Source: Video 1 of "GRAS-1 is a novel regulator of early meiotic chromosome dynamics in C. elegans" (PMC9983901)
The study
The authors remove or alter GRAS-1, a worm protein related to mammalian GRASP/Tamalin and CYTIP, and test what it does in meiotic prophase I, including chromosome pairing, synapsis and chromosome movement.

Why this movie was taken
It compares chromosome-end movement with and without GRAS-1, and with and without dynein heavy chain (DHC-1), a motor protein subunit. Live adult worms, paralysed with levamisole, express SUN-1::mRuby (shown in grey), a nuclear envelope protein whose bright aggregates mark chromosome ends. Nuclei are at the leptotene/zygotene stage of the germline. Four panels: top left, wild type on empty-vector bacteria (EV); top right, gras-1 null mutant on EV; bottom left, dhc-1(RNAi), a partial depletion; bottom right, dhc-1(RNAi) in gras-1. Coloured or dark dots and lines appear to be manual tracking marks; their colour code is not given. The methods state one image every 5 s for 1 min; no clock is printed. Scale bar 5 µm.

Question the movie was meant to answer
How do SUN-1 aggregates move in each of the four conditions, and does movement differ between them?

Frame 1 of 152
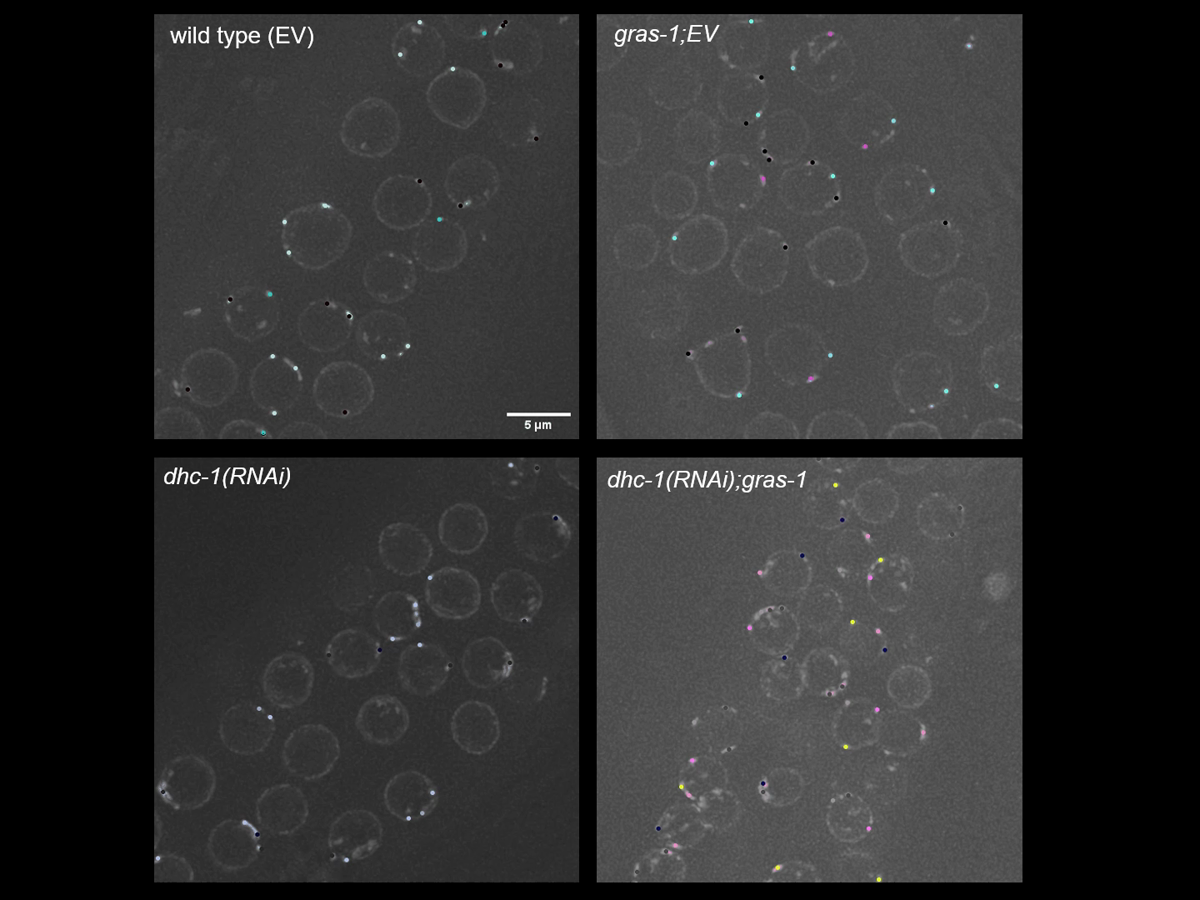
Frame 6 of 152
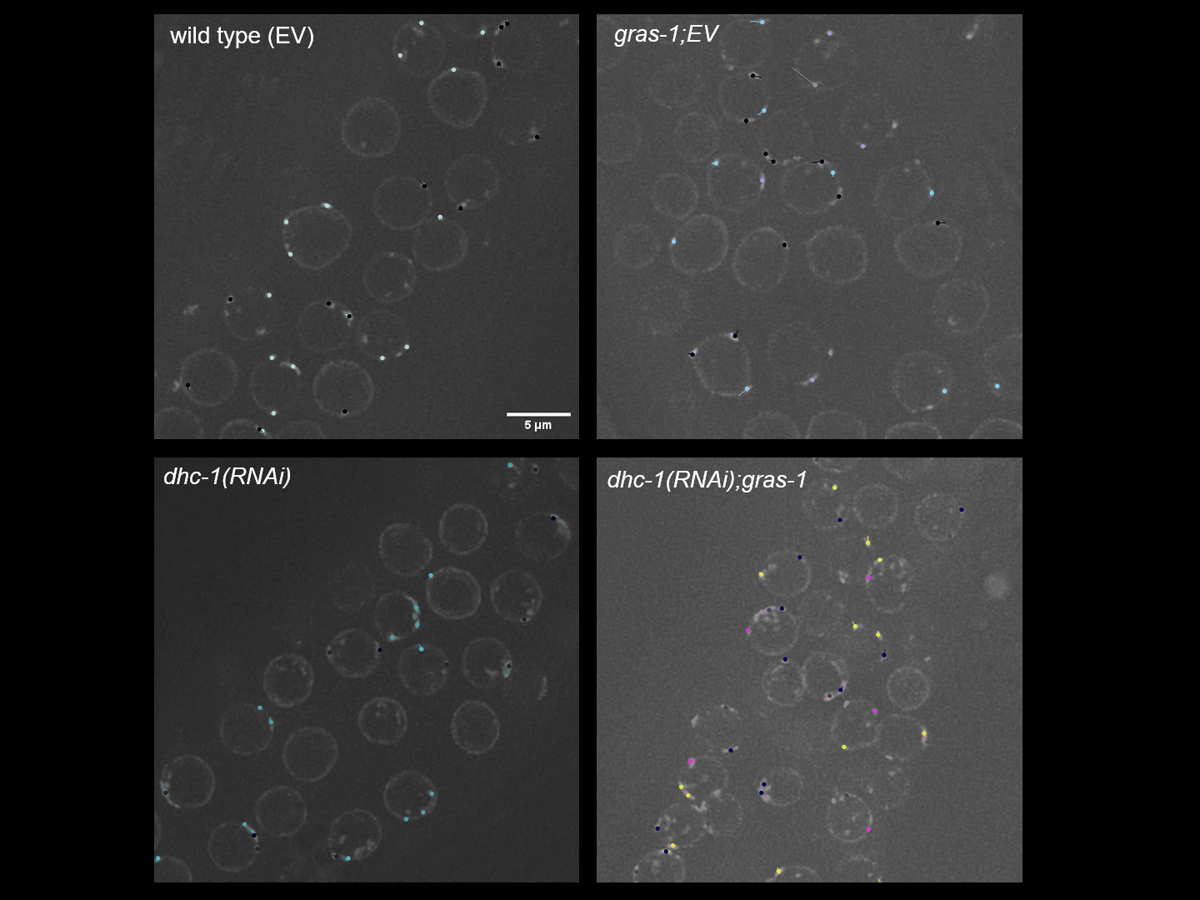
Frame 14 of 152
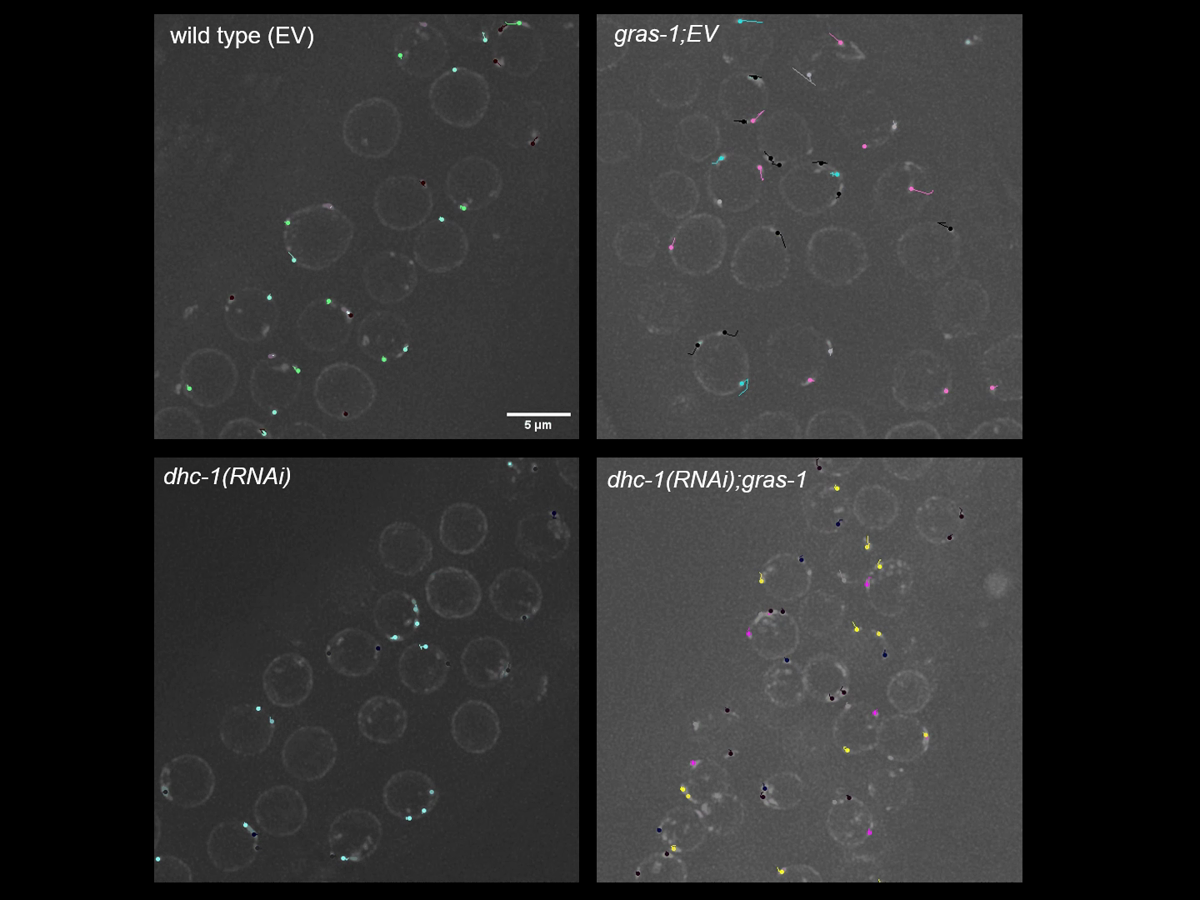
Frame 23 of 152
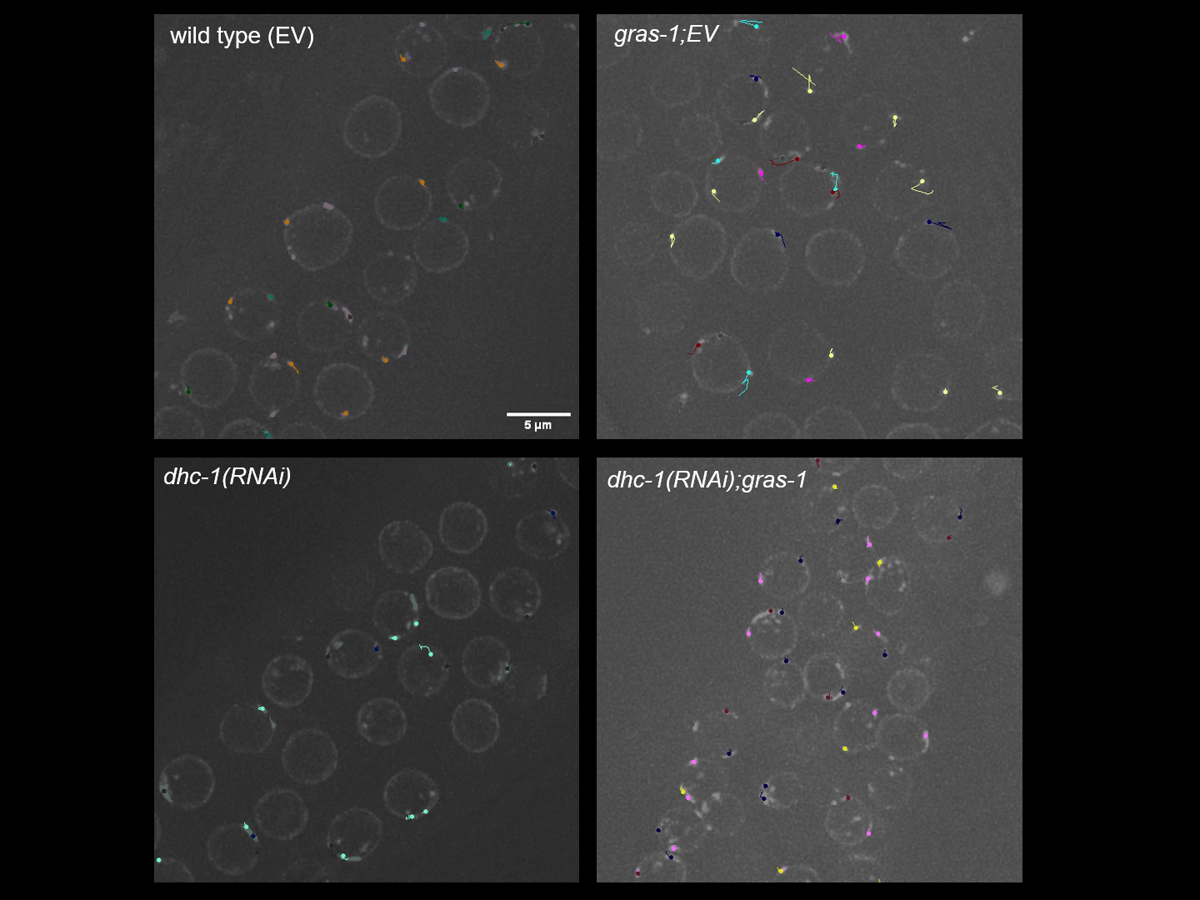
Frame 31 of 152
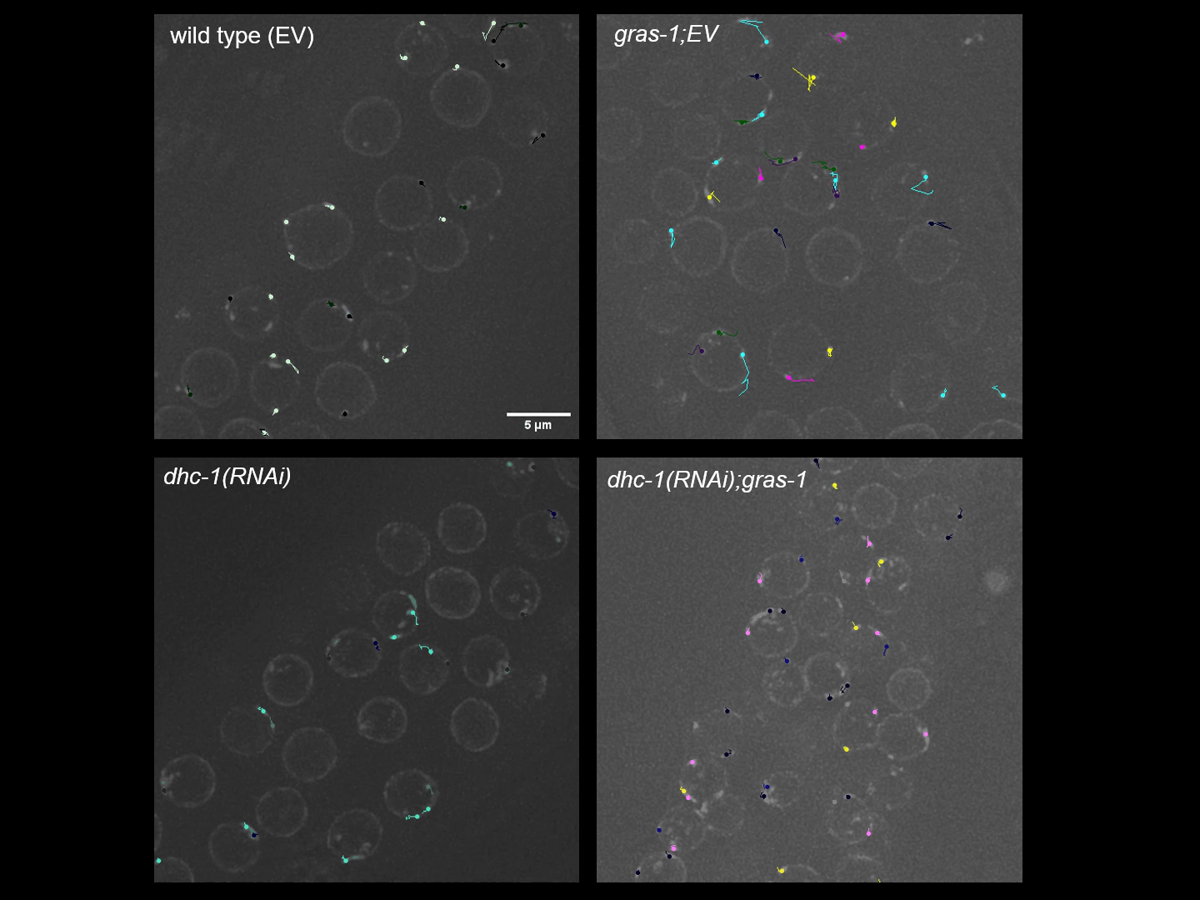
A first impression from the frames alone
GRAS-1 loss may raise the fraction of mobile chromosome ends, not just their speed. Over the minute, most wild-type SUN-1 aggregates stay about as local as those after dhc-1(RNAi) (typical spans about 0.4 µm and 0.2-0.5 µm). A minority of wild-type ends run more than 1 µm, and in gras-1 long paths become typical (about 1.6 µm). Wild-type ends could therefore switch between a held state and a pulled state, with GRAS-1 favouring the held one. This is inference. A uniform increase in motor force is the alternative, and one field per condition cannot separate the two.

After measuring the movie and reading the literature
Losing GRAS-1 lengthens chromosome-end paths; switching is unproven
In the two movie fields of worms without GRAS-1, most tracked chromosome ends (34 of 49, against 9 of 59 in wild type) travelled over a micrometre within a minute, but these data cannot tell whether more ends are set free or all ends simply move further, and the paper already reports the faster, longer movement.

Meiotic chromosome ends in the worm are dragged along the nuclear envelope by dynein. The first reader proposed that wild-type ends are mostly held and only sometimes pulled, and that losing GRAS-1 frees more ends rather than speeding them all up. Testing this needs sub-second 3D tracking, a killed-worm baseline and many germlines. None is available here, and the one model test that could be run came out undecided.

What is seen is real. The file holds one minute of 13 images, repeated. From the authors' drawn tracks, 4 of 27 wild-type ends covered more than 1 µm, against 18 of 27 in gras-1, 3 of 17 after dhc-1 depletion and 1 of 30 in the double condition; median spans were 0.58, 1.40, 0.58 and 0.48 µm. S2 Video repeats the wild-type to gras-1 difference (5/32 against 16/22). That wild-type ends are as local as dynein-depleted ones holds in this field only: its order changed with linking settings, and the paper's pooled speeds differ 1.57-fold.

The mechanism is untested. I compared two models with equal numbers of parameters: one changes only the share of large steps, the other stretches all steps. Each is ahead by about 2 log units in one movie, and resampling tracks gives either winner about half the time. On ideal simulated data the test picks the right model in 60 of 60 runs, so real ends follow neither simple form or differ too much from one another. Spans show no two groups. Tracks differ more than chance in wild type, but also in gras-1 and the double. Weak memory of step size in wild type, and larger gains among the largest steps, lean towards switching; the phospho-mutant fields lean slightly that way too. Two-thirds of wild-type steps lie below 40 nm/s, the background reported for killed worms, so a held end and measuring noise look alike.

Much of this is in print. The source paper plots the pooled speeds and states that processive and local movements occur in wild type, are exacerbated in gras-1 and are lost on dynein depletion. It proposes that GRAS-1 resists movement and contrasts it with FKB-6, whose loss shortens resting time. A review credits Wynne et al. with separating the two modes; that paper and the FKB-6 paper could not be opened. What I did not find is run frequency or resting time in gras-1. That is a modest open question, not a result. Single fields can mislead: the phosphomimetic field exceeds wild type (17/30 against 5/32), although the pooled data are equal.

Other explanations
(1) Fraction model: loss of GRAS-1 adds large steps of unchanged size. For: run weight 0.07 in wild type, 0.32 in gras-1 (S2: 0.10, 0.51); upper quantiles rise more than lower in both movies (S1 1.6-1.8x at the 10th-25th percentile, 2.3-2.5x at the 90th-95th); it is slightly ahead of scaling for the S2 phosphomimetic (-362.6 vs -359.0, 68% of track bootstraps) and phosphodead (-386.4 vs -385.4, 72%) fields. Against: for the null mutant negative log likelihoods, with the same number of parameters, are tied (lower is better: S1 -214.0 vs scaling -211.9; S2 -291.1 vs -293.0), track bootstraps favour it in 53% and 42%, and spans are not bimodal. About 0.3. 
(2) Uniform scaling: factor 1.58 (S1), 1.86 (S2). For: tied likelihood; KS after mean rescaling p=0.19 in S1. Against: KS p=0.02 in S2, rising quantile ratios, though a fixed noise floor alone would cause those. About 0.35. 
(3) Equal run weight, faster runs, fixed local part: worse for the null (S1 -209.3, S2 -278.0) but best for phosphodead (-391.3). This, or more and faster runs together: the remainder, about 0.35. 
Control: simulated independent steps were classified correctly in 60/60 for each truth. The tie in real data therefore means that neither simple form fits well, or that variation between tracks swamps it. 
(4) The 'held state' is only the measuring floor: killed worms give 0-40 nm/s (another set-up), and 68% of wild-type steps lie below 40 nm/s. Not excluded. 
(5) Choice of field, out-of-plane motion, choice of tracked aggregates, motion of whole nuclei: not excluded; the phosphomimetic field shows that field choice matters. Whole-field drift was up to about 0.4 µm over the minute and was subtracted.

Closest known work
Nearest opened: PMC9983901, the source: same data, longer and faster movement, two movement types exacerbated in gras-1, a proposed resistance by GRAS-1. What is left as new is only a question: is it run frequency or run speed? My data do not answer it. 
PMC6823321 (review; opened): says Wynne et al. 2012 separated processive runs from undirected small steps at 400 ms (runs 0.5 µm on average, up to 2 µm, rare but responsible for most exploration), and that FKB-6 increases resting time of aggregates. Same two-mode idea and a regulator of rest; a different gene. The originals, Wynne 2012 (PMC3255982) and Alleva 2017 (PMC5294783), could not be opened. 
PMC2991264 (opened in passages): Maxwellian SUN-1 speed distribution with long tails in about 10%, 24% in the background range, background 0-40 nm/s in killed worms. No GRAS-1. 
PMC3649994 (opened in passages): dhc-1 RNAi and spd-3 shorten tracks; fraction above 40 nm/s 65% in controls, 40% in spd-3. Similar measure, opposite direction. 
PMC9908027 (opened in passages): mjl-1 leaves residual motion of 22.7 nm/s, taken as diffusion. 
PMC6527391 (opened in passages): DEB-1 depletion keeps ends motile late; different stage.

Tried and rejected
First dot detectors failed on tangles or lost fast tracks and were replaced; a check's gras-1 numbers are biased low. A check gave no output (presumably a time-out) and was redone in checks. Two groups of spans: not supported by BIC, though about 50 tracks per set give limited power. Long directional runs in wild type: not seen at 5 s, where short runs would be missed. Drift: subtracted. Later loops as repeats: rejected, same images. 'Wild type equals dynein-depleted' as a general statement: rejected, pooled means differ 1.57-fold.

